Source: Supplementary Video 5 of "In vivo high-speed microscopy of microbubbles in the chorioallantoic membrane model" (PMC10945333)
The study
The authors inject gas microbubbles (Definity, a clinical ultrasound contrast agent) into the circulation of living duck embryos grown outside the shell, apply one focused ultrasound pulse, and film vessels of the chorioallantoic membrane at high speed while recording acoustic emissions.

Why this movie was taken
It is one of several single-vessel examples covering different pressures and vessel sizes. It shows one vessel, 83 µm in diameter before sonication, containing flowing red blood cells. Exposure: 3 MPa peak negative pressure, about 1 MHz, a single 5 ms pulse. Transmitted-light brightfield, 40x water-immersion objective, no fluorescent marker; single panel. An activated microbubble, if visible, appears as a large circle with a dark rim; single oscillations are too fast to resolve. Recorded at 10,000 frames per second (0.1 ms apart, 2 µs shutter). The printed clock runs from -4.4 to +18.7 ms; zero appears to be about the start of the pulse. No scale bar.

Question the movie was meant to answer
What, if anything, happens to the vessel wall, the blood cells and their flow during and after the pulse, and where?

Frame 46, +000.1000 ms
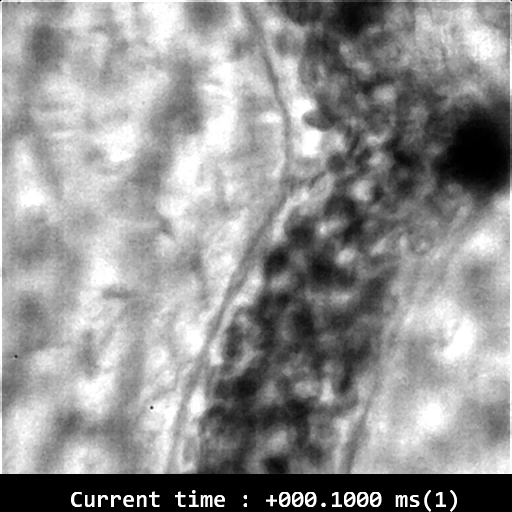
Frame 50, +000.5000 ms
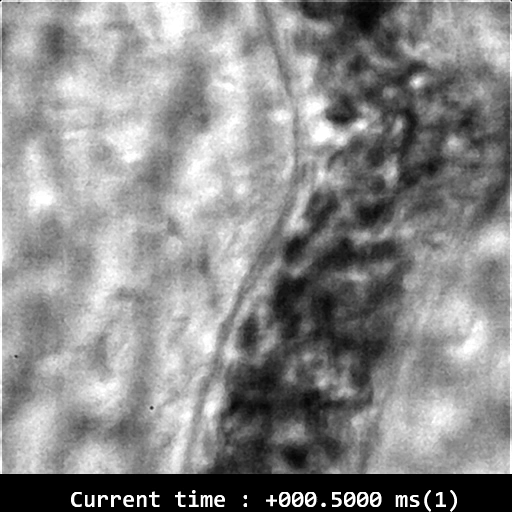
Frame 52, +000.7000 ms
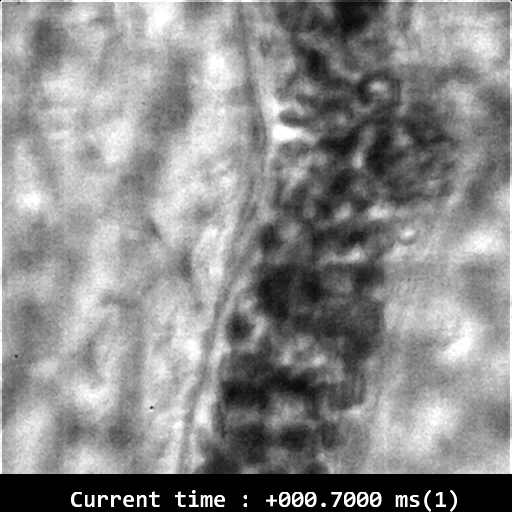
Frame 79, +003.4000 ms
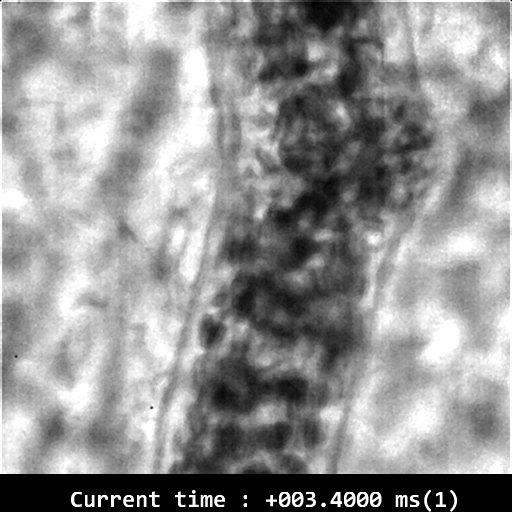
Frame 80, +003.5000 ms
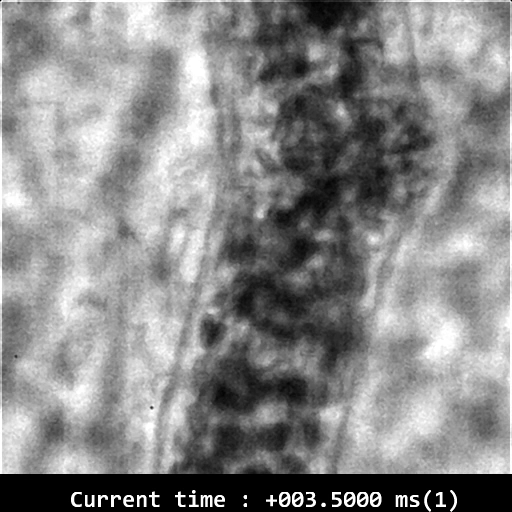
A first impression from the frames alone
More blood rushes into the site than a 40 µm bubble could have displaced. Seen (notes): upstream cells jump away only about 4 µm as the gas appears. Downstream cells then run about 20 µm toward the site, and upstream cells at least 7 µm. Inference: a 40 µm sphere holds about 34 pL. With an 83 µm round lumen (about 5400 µm2), 4 µm of displacement in each direction is about 43 pL, so the first jump roughly matches the gas volume. The return flow is far larger: about 108 pL from downstream alone if the column moves as a plug, or roughly half that if axial cells outrun the mean. Extra space must have opened. Candidates are a wall pouch deeper than this plane shows, a leak, larger gas beyond the field, or, late in the interval, some downstream blood passing through as upstream cells turned back. This budget could detect leakage without visible cells in the tissue.

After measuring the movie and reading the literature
Blood rushes in; a bulge could hold it
In one ultrasound-treated vessel, blood rushes toward the spot where a bubble pushed out through the wall, but once flow is averaged across the vessel the extra volume can fit in the visible bulge, so this movie does not prove a hidden leak or rule one out.

What this movie cannot test comes first: it has one focal plane and no dye, so neither bulge depth nor leaked volume is measured, and downstream flow is unreadable in frames 44-53 because the vessel sways. The volume budget covers one vessel.

The pulse drives gas out past the resting position of the right wall. It leaves the field within about 0.5 ms, the vessel recoils, and a blood-filled bulge remains. Blood does run in from both ends. Upstream cells step back about 5 µm, then run in 12-13 µm. Downstream axial cells run in 20-23 µm after frame 54. Before the pulse, flux matches at every section.

The reader's arithmetic does not hold. The column is not a plug: averaged over the section, downstream displacement is about 0.4 of the axial value, giving 46-55 pL rather than 118-128 pL. The gas is anywhere from 32 to 101 pL, depending on threshold. In frames 54-94, with no gas in view, net inflow is about 45 pL and tracked widening about 44 pL, with an error near ±20 pL. Traced bulge volume, 60-128 pL, can hold the roughly 70 pL that entered. Against this, the bulge's right edge retreats in that window and the widening comes from larger left-wall recoil; the agreement is therefore compatible with closure, not proof of it.

One imbalance survives. From +5.2 to +18.7 ms, upstream inflow returns in 3 of 3 sections while downstream displacement nets about zero in 3 of 3. About 22 pL is retained, spread along the injured segment. Apparent widening is 19 pL, but about half is shared by outside tissue, and a few cells project at the bulge edge. Leakage, distension and a jammed outlet remain open.

In comparison, the intact 1 MPa vessel rebalances, and the visibly bleeding 41 µm vessel keeps converging: one vessel each. The early two-sided rush is not cleanly repeated: it is weak in the first, and in the second the lower section initially moves away.

The paper marks convergence, bubble exit, wall damage and leakage on this vessel and says cells are drawn to the site. I found no volume balance in the parts read. Its 5 ms panel shows forward flow on both sides; I measure downstream flow still reversed at 5.2-7.9 ms.

Verdict: the inflow is real and already reported. The mismatch is largely a plug-flow and gas-size overstatement. The late failure of outflow is a modest, single-vessel addition.

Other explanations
1. Substantial leak not seen in this plane. For: outflow stays near zero for 13 ms while inflow recovers; S4, which visibly bleeds, shows sustained convergence and S1, intact, does not (one vessel each); cells project at the bulge margin in frames 165-232; after allowing for outside-tissue motion about half of the late uptake lacks measured widening. Against: flux falls gradually over rows 300-60, not at a point; few cells outside; the residual is smaller than the ±20 pL error. About 35%.

2. Larger gas than 34 pL. For: 32-101 pL by threshold. Explains only frames 45-51 unless gas persists out of plane. About 50% as a contributor.

3. Plug-flow overestimate. Measured: area-mean is about 0.4 of axial displacement downstream. It removes most of the claimed mismatch, assuming axial symmetry.

4. Lengthening of the sideways-pulled vessel. The vessel recoils in frames 51-60 while inflow continues. Minor.

5. Drift, focus or splice artefact. Pre-pulse tissue is static and pre-pulse volume change 0.3 pL; the focus jump at frames 94-95 is excluded. Unlikely for the inflow, but tissue creep of 1-4 px limits late wall measurements.

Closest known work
Nearest: PMC10945333 (opened), the source paper: same movie, same convergence, bubble exit and leakage, with PIV on another vessel. Left as new: a two-section volume balance, and that downstream outflow had not recovered by 18.7 ms in this vessel.

PMC11798480 (opened, passages): bubbles penetrate brain microvessel walls in slices; no blood flow or pressure, so no inflow test.

PMC3197572 (opened, passages): laser rupture of mouse arterioles, bleed sized by red-cell core diameter (78 µm by 3 s); not by flow balance, and far slower.

Searches at checks showed no millisecond flux balance of a cavitation breach; titles and openings only.

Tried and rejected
- Integrating downstream flow through frames 45-53: wall and cells mix during sway.
- Left-wall patch matching for frames 44-45: incompatible answers.
- Local tissue subtraction in late intervals: noisy at frames 117-137 (up to -2.1 px), so chained raw tracks were used.
- Late widening as proof of distension: rejected, because about half is shared by outside tissue.
- My first statement that two-sided convergence repeats in 2 of 2 movies: withdrawn, because the lower section of S4 initially moves away and S1 is weak.

